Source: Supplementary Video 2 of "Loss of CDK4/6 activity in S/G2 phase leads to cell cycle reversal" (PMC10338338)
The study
The authors use live imaging and automated tracking of single cultured human cells to test what happens to cells already in S/G2 phase when mitogen signalling, or the kinases CDK4/6 that act downstream of it, is blocked.

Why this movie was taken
It is a single-cell example of treatment with a CDK4/6 inhibitor. MCF-10A cells (non-transformed human breast epithelium) express three markers, shown left to right: a CDK2 activity sensor (green; mainly nuclear when CDK2 activity is low, moving to the cytoplasm as it rises), an APC/C degron reporter (red; destroyed when APC/C is active, accumulating when it is off) and H2B-mTurquoise (blue; nuclei). White arrows mark the tracked cell, which the crop keeps centred. Each image box is 40 × 40 µm. Below, CDK2 activity (green) and APC/C activity (red) are plotted against time in hours, from -12 to just past 28. The inhibitor is added at time 0 (dashed line), with the cell in S/G2.

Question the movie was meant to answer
How do CDK2 activity, APC/C activity and the fate of a cell in S/G2 behave before and after CDK4/6 inhibition?

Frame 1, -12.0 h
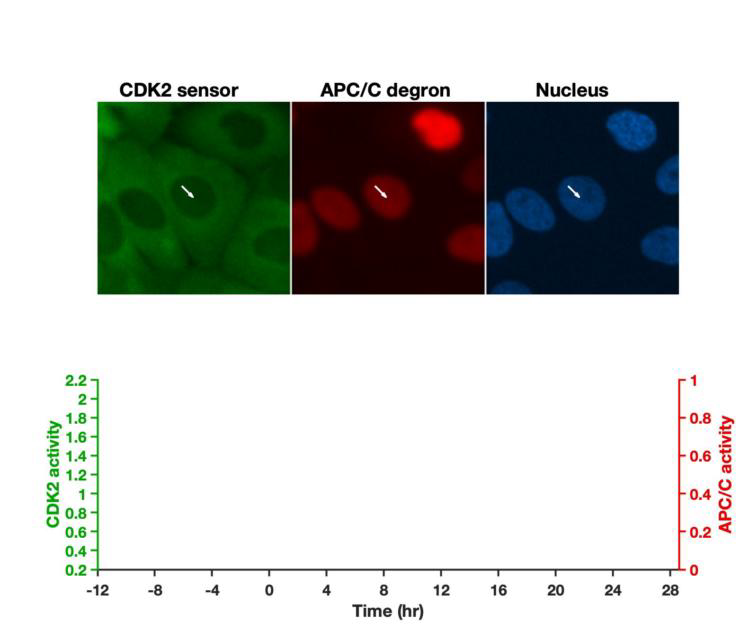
These MCF-10A epithelial cells divide when mitogens drive cyclin D-CDK4/6 to phosphorylate Rb, freeing E2F to switch on cyclins E and A, which activate CDK2. In the textbook model, CDK2 then keeps Rb phosphorylated without further help from CDK4/6. Around S-phase entry, CDK2 and the E2F target Emi1 shut off APC/C-Cdh1, so cyclin A and other APC/C substrates can build up toward mitosis. The experiment tests that independence: if CDK4/6 is blocked once a cell is in S/G2, does it hold CDK2 on and APC/C off until it divides, or can it fall back?

Twelve hours before the drug, the tracked cell is in interphase, with a smooth oval nucleus and no condensed chromosomes. It already has substantial CDK2 activity, since the sensor is depleted from its nucleus relative to the cytoplasm by about a third. Its nucleus also clearly holds the APC/C degron reporter, so APC/C is probably off and the cell is in S or G2. One neighbour is much brighter in degron and is probably further into S/G2, as expected in an unsynchronised culture, although cells can also differ in reporter expression. The activity traces have not begun, so one frame cannot show whether this cell will divide before the drug arrives.

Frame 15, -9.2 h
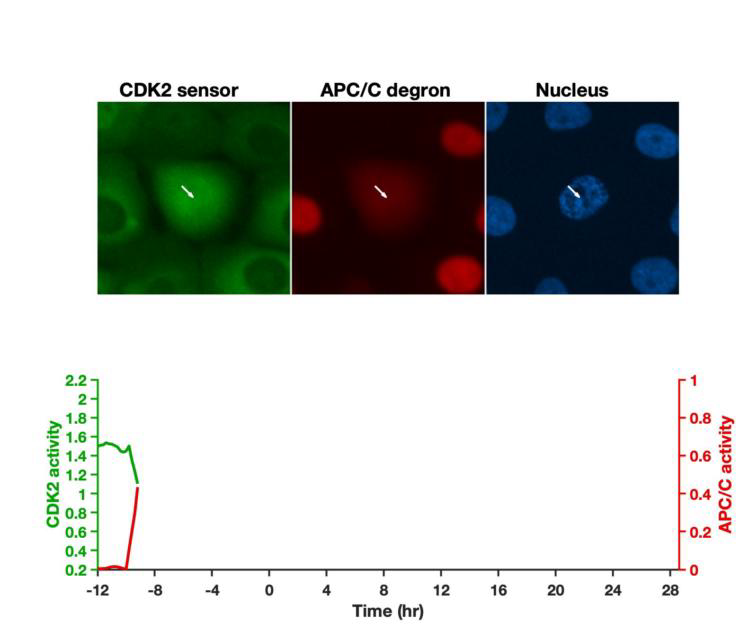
The tracked cell has left G2 and entered mitosis, nine hours before the drug, so the cell later treated should be one of its daughters. Its chromatin has condensed into separate threads and clumps, and both the CDK2 sensor and the degron reporter, nuclear-excluded and nuclear until -9.4 h, now fill a rounded cell, so the nuclear envelope has broken down within the last 12 minutes, probably driven by cyclin B-CDK1.

The plotted CDK2 fall (about 1.5 to 1.1) and APC/C rise (to about 0.4) therefore cannot be taken at face value: without an envelope, the sensor ratio approaches 1 and the degron is diluted into the cytoplasm. Up to -9.4 h the degron was still brightening and the nucleus excluded the sensor more sharply than ever, although the traces had already turned; the spindle checkpoint also normally restrains APC/C-Cdc20 until chromosomes align. The bright neighbour supports this, keeping its degron at metaphase and losing it by the time it had divided.

Degron rose steadily from -12 h until breakdown, so this cell was already accumulating APC/C substrates in G2 or late S when the movie began.

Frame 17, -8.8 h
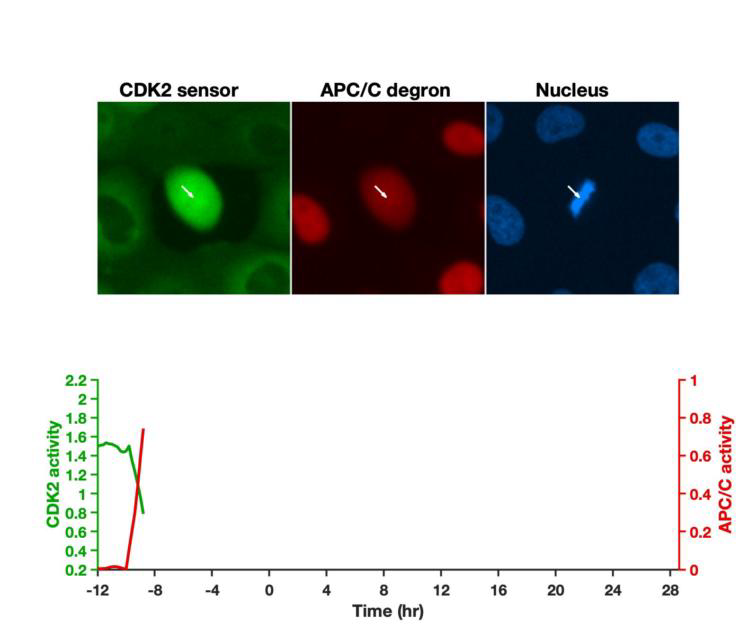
The cell has gone from scattered chromosomes to metaphase in under half an hour. Spindle microtubules and kinetochore motors have presumably gathered the chromosomes into the compact plate, already formed by -9.0 h and still undivided now. The plate lies across the cell's long axis, so the spindle probably runs along that axis, and the daughters should separate that way. The cell has also pulled in and rounded further, probably through actomyosin contraction and loosened adhesion, giving the spindle room.

The degron reporter persists and even looks brighter, largely because rounding thickens the cell, so degradation of APC/C targets has not visibly begun and chromatids remain together. The plotted APC/C rise to about 0.75 therefore still does not match reporter loss. My dilution explanation now falls short, as does mixing alone for a CDK2 ratio near 0.8. Trace smoothing across mitosis, or a cytoplasmic sampling region falling at the rounded cell's edge, could contribute.

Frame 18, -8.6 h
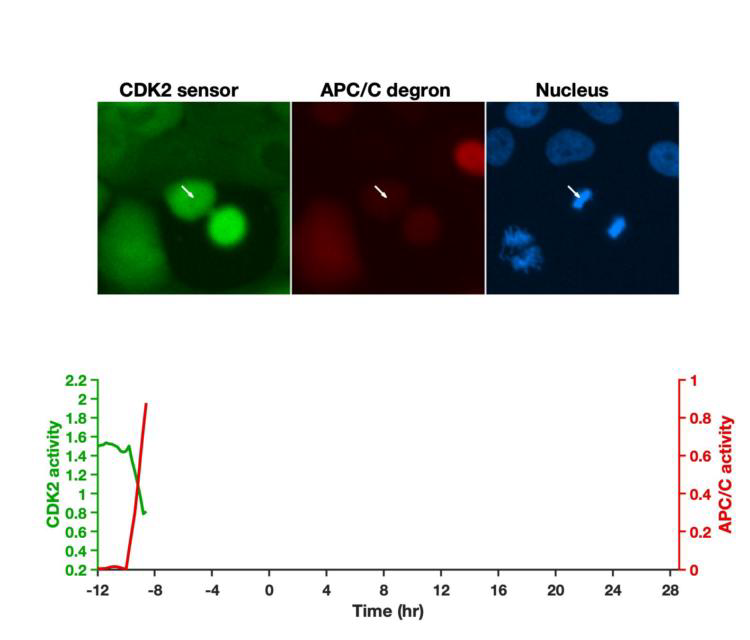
The cell has passed the spindle checkpoint and split its chromosomes, all within about 12 minutes. APC/C-Cdc20 presumably destroyed securin and cyclin B, freeing separase to cut cohesin. Two compact, parallel chromatin masses now sit roughly 10 µm apart in separate-looking cell bodies, along the axis the metaphase plate predicted, so cytokinesis is well advanced.

The degron reporter has dropped sharply in both daughters while the CDK2 sensor stays bright, especially in the rounder sister, so thinning or dilution cannot explain the loss: APC/C is now destroying it. The plotted APC/C activity, near 0.9, finally agrees with the images, though its earlier rise still preceded visible loss. The CDK2 sensor still fills both daughters without a nuclear boundary, so the plotted 0.8 is not yet a reliable measure of activity.

A neighbour has also entered mitosis: its chromosomes have condensed and its degron has spread from the nucleus through the cell, dimming without necessarily being degraded.

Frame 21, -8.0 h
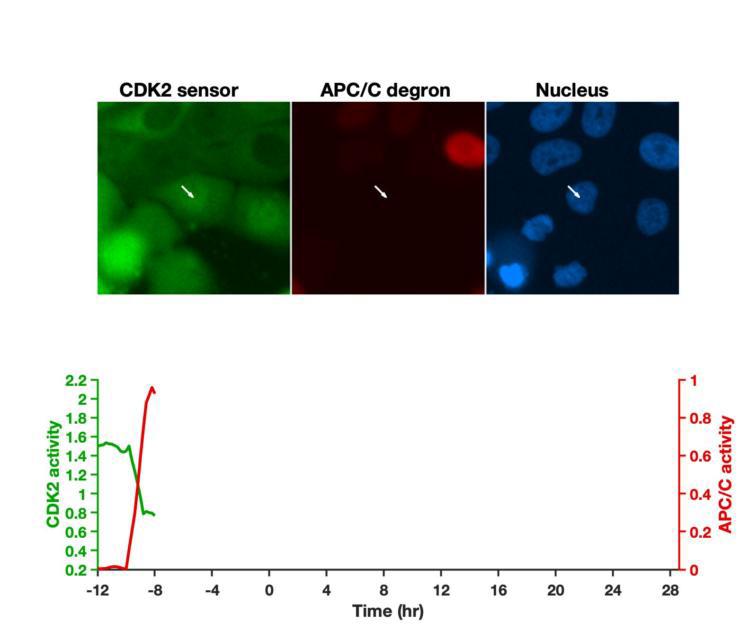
The tracked daughter has left mitosis and rebuilt an interphase nucleus in about half an hour. Its chromatin had already loosened by -8.4 h and now fills a smooth, rounded nucleus, while both daughters have flattened and respread, as expected once phosphatases reverse CDK1 phosphorylation. The degron has been undetectable since -8.4 h, so APC/C has cleared it; in other cells, Cdh1 now takes over from Cdc20, keeping cyclin A low through G1.

The CDK2 sensor is becoming slightly brighter over the nucleus, more clearly in the sister, which suggests the envelope has resealed and nuclear import resumed. The plotted value, just under 0.8, is therefore becoming interpretable as low CDK2 activity in a newborn G1 cell. To be in S/G2 at drug addition, this cell must raise CDK2 and inactivate APC/C within eight hours.

The mitotic neighbour repeats the sequence: its degron is bright at metaphase, dimmer at anaphase and gone as its daughters' chromatin decondenses, confirming that its earlier dimming was mostly dilution.

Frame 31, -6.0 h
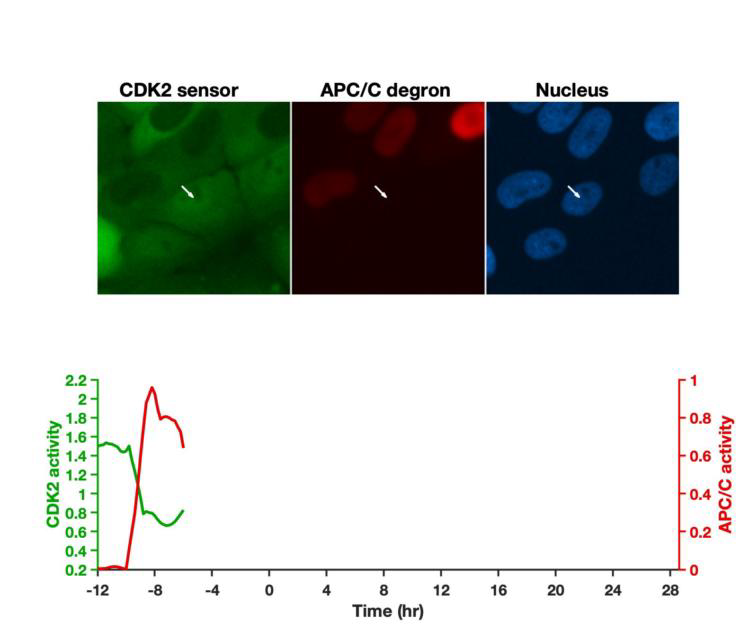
The daughter passes through its CDK2 low point and starts back up barely two hours after dividing, so it seems to be committing to another cycle rather than resting in G1. CDK2 activity bottoms out near 0.66 at about -7 h, when the sensor is clearly brighter in the nucleus than in the cytoplasm, then climbs to about 0.8 as that contrast fades. The nucleus has also enlarged and become a smooth oval, consistent with chromatin decondensation and nuclear import.

The degron is still undetectable, so APC/C remains largely active, probably through Cdh1. Cyclin E-CDK2 probably drives the early rise, because cyclin E, unlike cyclin A, is not an APC/C substrate; CDK4/6 activity or Rb phosphorylation carried over from the mother could explain the quick start. The plotted APC/C decline to about 0.65 may be early inactivation, but with so little degron it is weak evidence.

Three neighbours show the next step: their nuclei exclude the CDK2 sensor and gradually accumulate degron, indicating that APC/C is off.

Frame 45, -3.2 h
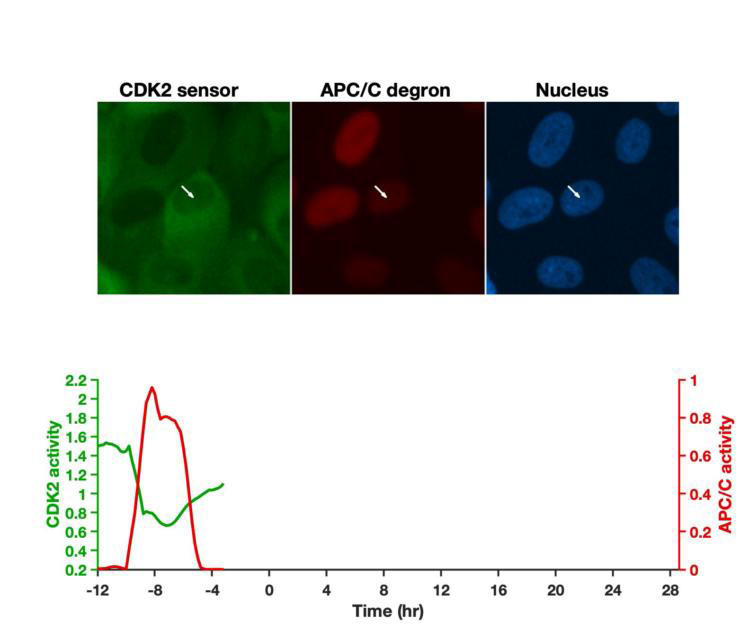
The daughter has switched APC/C off, probably entering S phase three to four hours after it was born and well ahead of the drug. APC/C activity collapses from about 0.65 to near zero within roughly 1.4 hours, while CDK2 climbs gradually from 0.8 to 1.1 and its sensor becomes clearly excluded from the nucleus. CDK2 began rising before APC/C's steep fall, which fits CDK2 and Emi1 disabling Cdh1. Mutual inhibition between Emi1 and APC/C-Cdh1, known from other work (PMC7736809), would make that step switch-like.

The degron leaves background in this nucleus at about -5.5 h, midway through the plotted fall, and then brightens steadily, because a stabilised protein still has to be synthesised. This supports my tentative reading of early inactivation at -6.0 h. Cyclin A should now be accumulating too, although CDK2's rise slows rather than accelerates. A neighbour below follows the same path, while the brightest-degron neighbour enters mitosis and loses its reporter.

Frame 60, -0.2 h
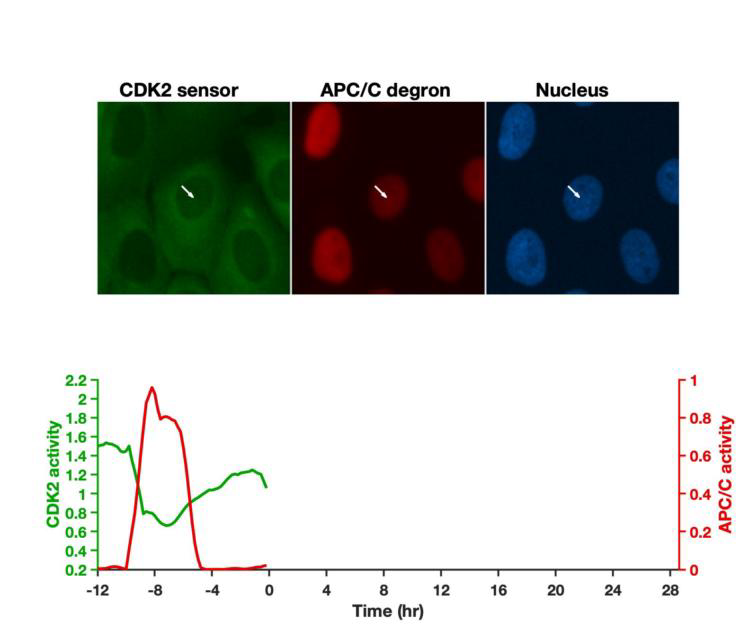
The daughter is advancing through what is probably S phase, so it meets the inhibitor with APC/C off and CDK2 on, the state the experiment requires. Its degron keeps brightening in the nucleus, as expected if synthesis continues while Emi1 and CDK2 hold Cdh1 in check, and plotted APC/C stays essentially at zero. It has had APC/C off for only about 4.5-5.5 h, and its CDK2 peaks near 1.25, below the roughly 1.5 of its mother in G2, so mitosis is probably still hours away.

Plotted CDK2 then slips to about 1.07 between roughly -1 h and -0.2 h, nominally before the drug. The images do not show a matching loss: the sensor's cytoplasm-to-nucleus ratio stays near 1.15-1.2 through these frames. Most of the slip is therefore probably smoothing that draws on post-drug time points, as I suspected across mitosis, and CDK2 has not shut down. Neighbours still exclude the sensor and gain degron.

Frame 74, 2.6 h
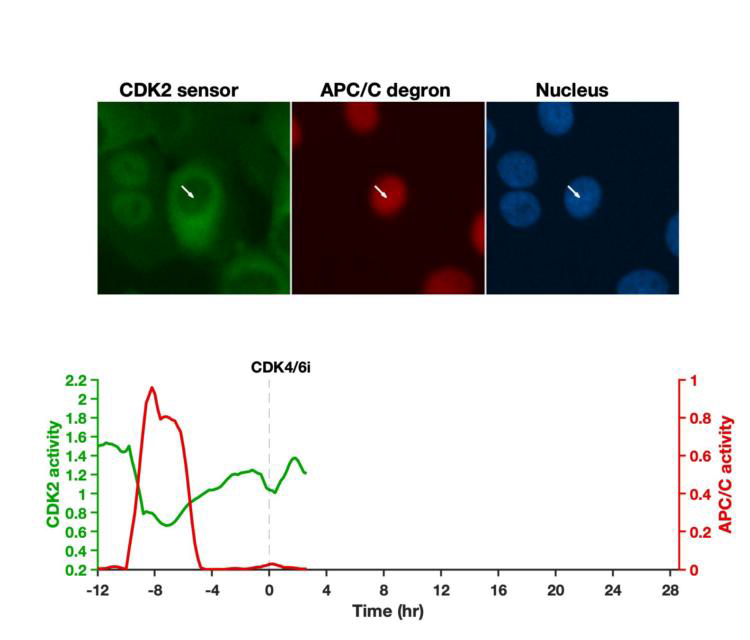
The cell holds its S/G2 state through the first 2.6 h of CDK4/6 inhibition. APC/C stays near zero and, apart from a jump at drug addition that all markers and the background share, the degron keeps accumulating in the nucleus, so Emi1 and CDK2 are presumably still restraining Cdh1.

As the drug goes in, the cell abruptly pulls in, its nucleus shrinks by about a sixth and the CDK2 sensor's cytoplasm-to-nucleus ratio drops from about 1.2 to 0.9, recovering within about an hour. Plotted CDK2 dips to 1.0, rebounds to 1.38, then eases to 1.2. A vehicle-treated cell in the same study dips from 1.5 to 1.2 and rebounds to 1.7, so the dip is most likely a response to handling or medium change, perhaps osmotic, rather than to lost CDK4/6 activity.

A neighbour with abundant degron shows that a cell near mitosis can finish: it condenses its chromosomes, forms a metaphase plate by 1.0-1.2 h, separates them by 1.4 h and loses its degron. Its daughters' nuclei now retain the CDK2 sensor, indicating low CDK2.

The tracked cell was further from mitosis. Cyclin A-CDK2 may be keeping Rb phosphorylated, or existing E2F products may simply not have decayed; these hours cannot distinguish them.

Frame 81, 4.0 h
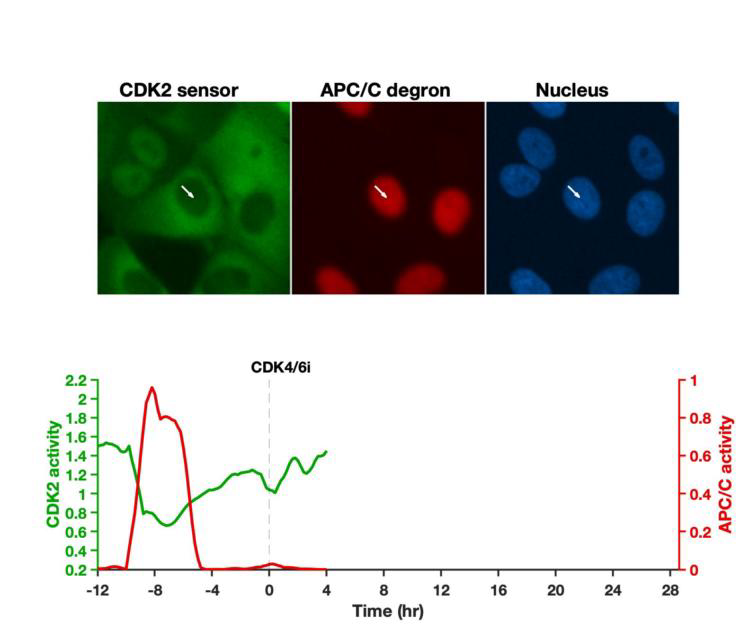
The cell is still moving forward through S/G2 without CDK4/6, raising CDK2 rather than merely holding it. CDK2 activity climbs from about 1.2 to 1.44, close to its mother's G2 level of roughly 1.5, while APC/C stays at zero and the degron keeps brightening in the nucleus. With its destruction blocked, cyclin A is probably accumulating and driving CDK2. The cell flattens and respreads over this interval, yet the nucleus still excludes the sensor and the degron does not dim, so compaction alone no longer explains the earlier gains.

The neighbouring daughters born after drug addition behave differently: their nuclei retain the CDK2 sensor and show no degron, so CDK2 is low and APC/C active. At a similar age, the tracked cell had also only just begun to recover, so they are not yet clearly arrested.

Four hours of drug have therefore not reversed S/G2, but E2F products made earlier could still be sustaining it.

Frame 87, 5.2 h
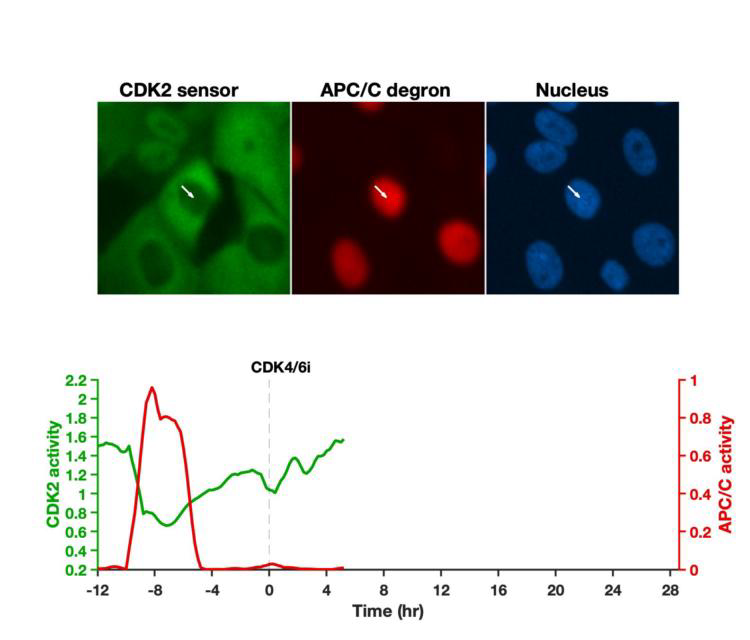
The tracked cell has reached the CDK2 activity its mother had before mitosis, after more than five hours without CDK4/6 activity, but it has not entered mitosis. CDK2 rises from 1.44 to about 1.55 by 4.8 h, then levels off. APC/C remains essentially off, the degron stays bright and nuclear, and the chromatin is uncondensed. The cell has also retracted into a more compact shape with brighter cytoplasm on one side, so shape may inflate the last part of the CDK2 rise. Retraction could reflect migration; without condensation it is not evidence of mitotic rounding.

A degron-rich neighbour below does divide: its chromosomes have condensed and its degron has spread through the cell by 4.6 h. By 5.0 h the degron is lost, and a small re-forming nucleus appears at 5.2 h. S/G2 cells near mitosis can therefore still finish.

The daughters born around 1.4 h still retain the CDK2 sensor and lack degron. At this age the tracked cell's CDK2 was already recovering, so a G1 block by the drug is now more likely.

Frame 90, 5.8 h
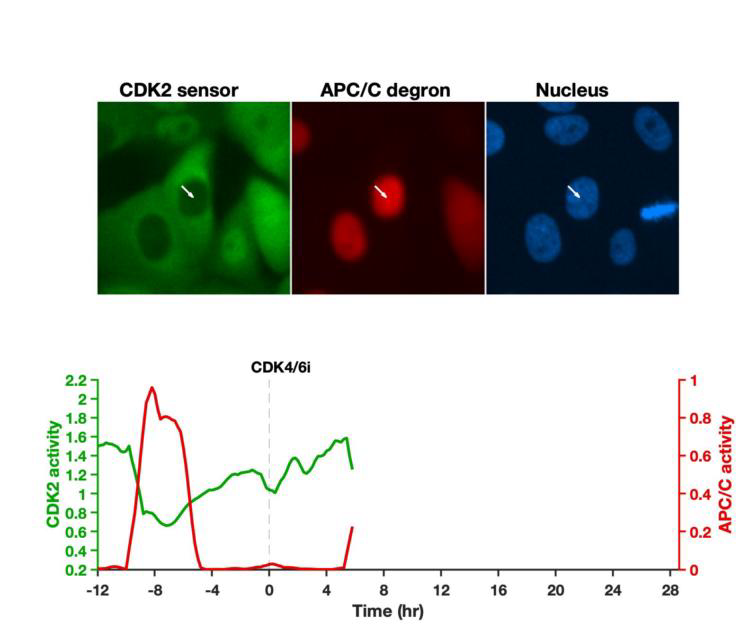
The tracked cell still looks like an S/G2 cell, although its traces have begun to turn the other way. Plotted CDK2 drops from about 1.58 to 1.26 after 5.4 h, and APC/C climbs to about 0.22. Yet its intact nucleus still excludes the CDK2 sensor, its degron remains bright and nuclear, and its chromosomes have not condensed. Before the mother's mitosis, the traces also turned while the degron was still brightening, so smoothing may again be pulling an upcoming change backward. That change could be mitosis or, after nearly six hours without CDK4/6, a genuine fall-back from G2. Chromosome condensation or degron loss from an intact nucleus would separate these.

A degron-rich neighbour enters mitosis under the drug, going from an intact nucleus at 5.4 h to condensed chromosomes at 5.6 h and a metaphase plate at 5.8 h. Its degron spreads and dims by dilution. The newborn cell near it now concentrates the CDK2 sensor in its nucleus and lacks degron, consistent with G1.

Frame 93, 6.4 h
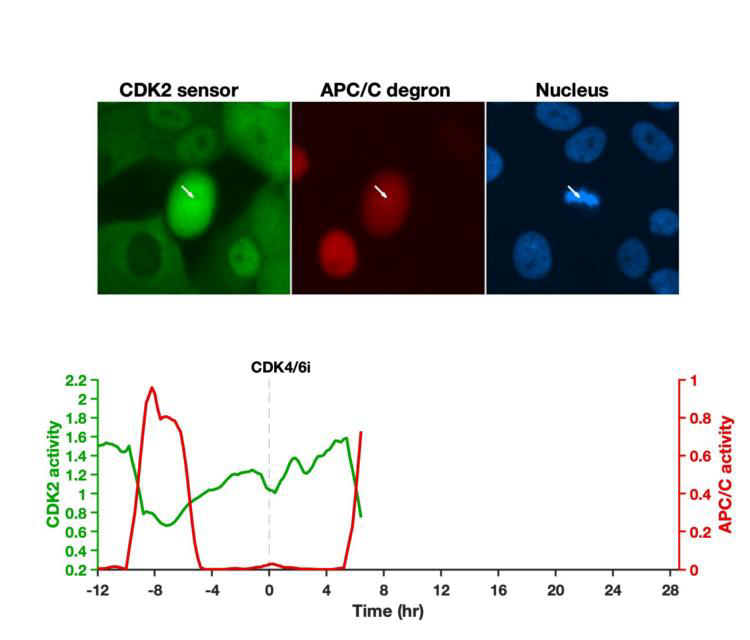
The tracked cell has entered mitosis after six hours of CDK4/6 inhibition, so the turn in its traces heralded division, not a fall-back from G2. By 6.0 h its chromosomes have condensed into clumps, and the degron and CDK2 sensor have spread through the whole cell, so the envelope has broken down, probably through cyclin B-CDK1. The spindle then gathers the chromosomes into a plate by 6.2 h, still slightly ragged and undivided at 6.4 h, while the cell rounds up.

As in the mother, the degron persists, so plotted APC/C near 0.73 and CDK2 near 0.75 are again ahead of the biology. The neighbour gives the real order: it still holds degron as its chromosomes separate at 6.0 h and has lost it by 6.2 h.

About 10.5-11.5 h passed between APC/C switching off and mitosis. CDK2 may have sustained itself, or the cell may simply have reached mitosis before its E2F products decayed; this division cannot separate the two.

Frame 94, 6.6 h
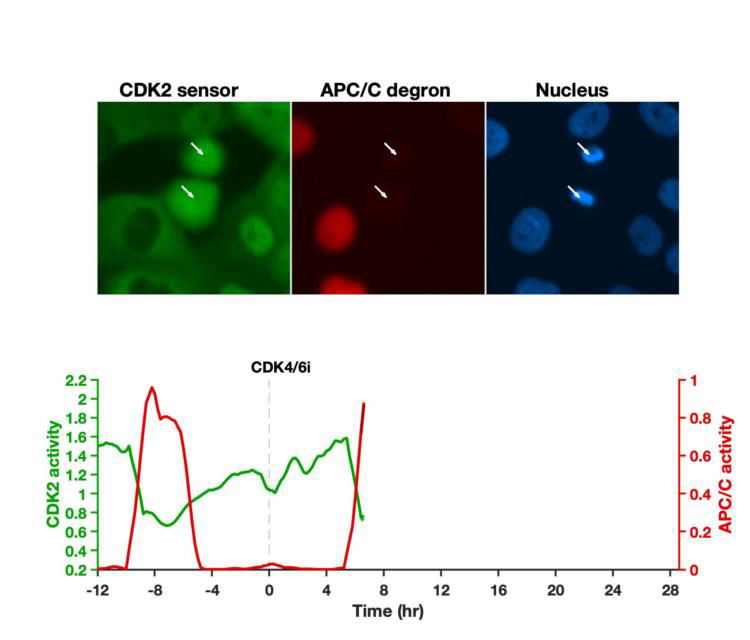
The cell has satisfied the spindle checkpoint and completed S/G2 and chromosome segregation despite 6.6 h of CDK4/6 inhibition. Within one 12-minute interval, the slightly ragged plate has split into two compact chromatin masses about 9 µm apart, with no visible bridge, and the cleavage furrow has pinched the cell into two bodies. This matches its mother's drug-free division, so mitotic exit does not visibly need CDK4/6 here.

The degron has fallen almost to background in both daughters, while the CDK2 sensor dims only modestly and a neighbour's nucleus keeps its degron. Thinning or bleaching therefore cannot explain the loss: APC/C, probably with Cdc20, is destroying it. Plotted APC/C, near 0.88, now agrees with the images. CDK2 near 0.75 remains unreliable because no nuclear boundary is visible.

Both daughters, now marked, start G1 without CDK4/6 activity. Their mother's CDK2 began recovering about two hours after birth; whether theirs does is the next test.

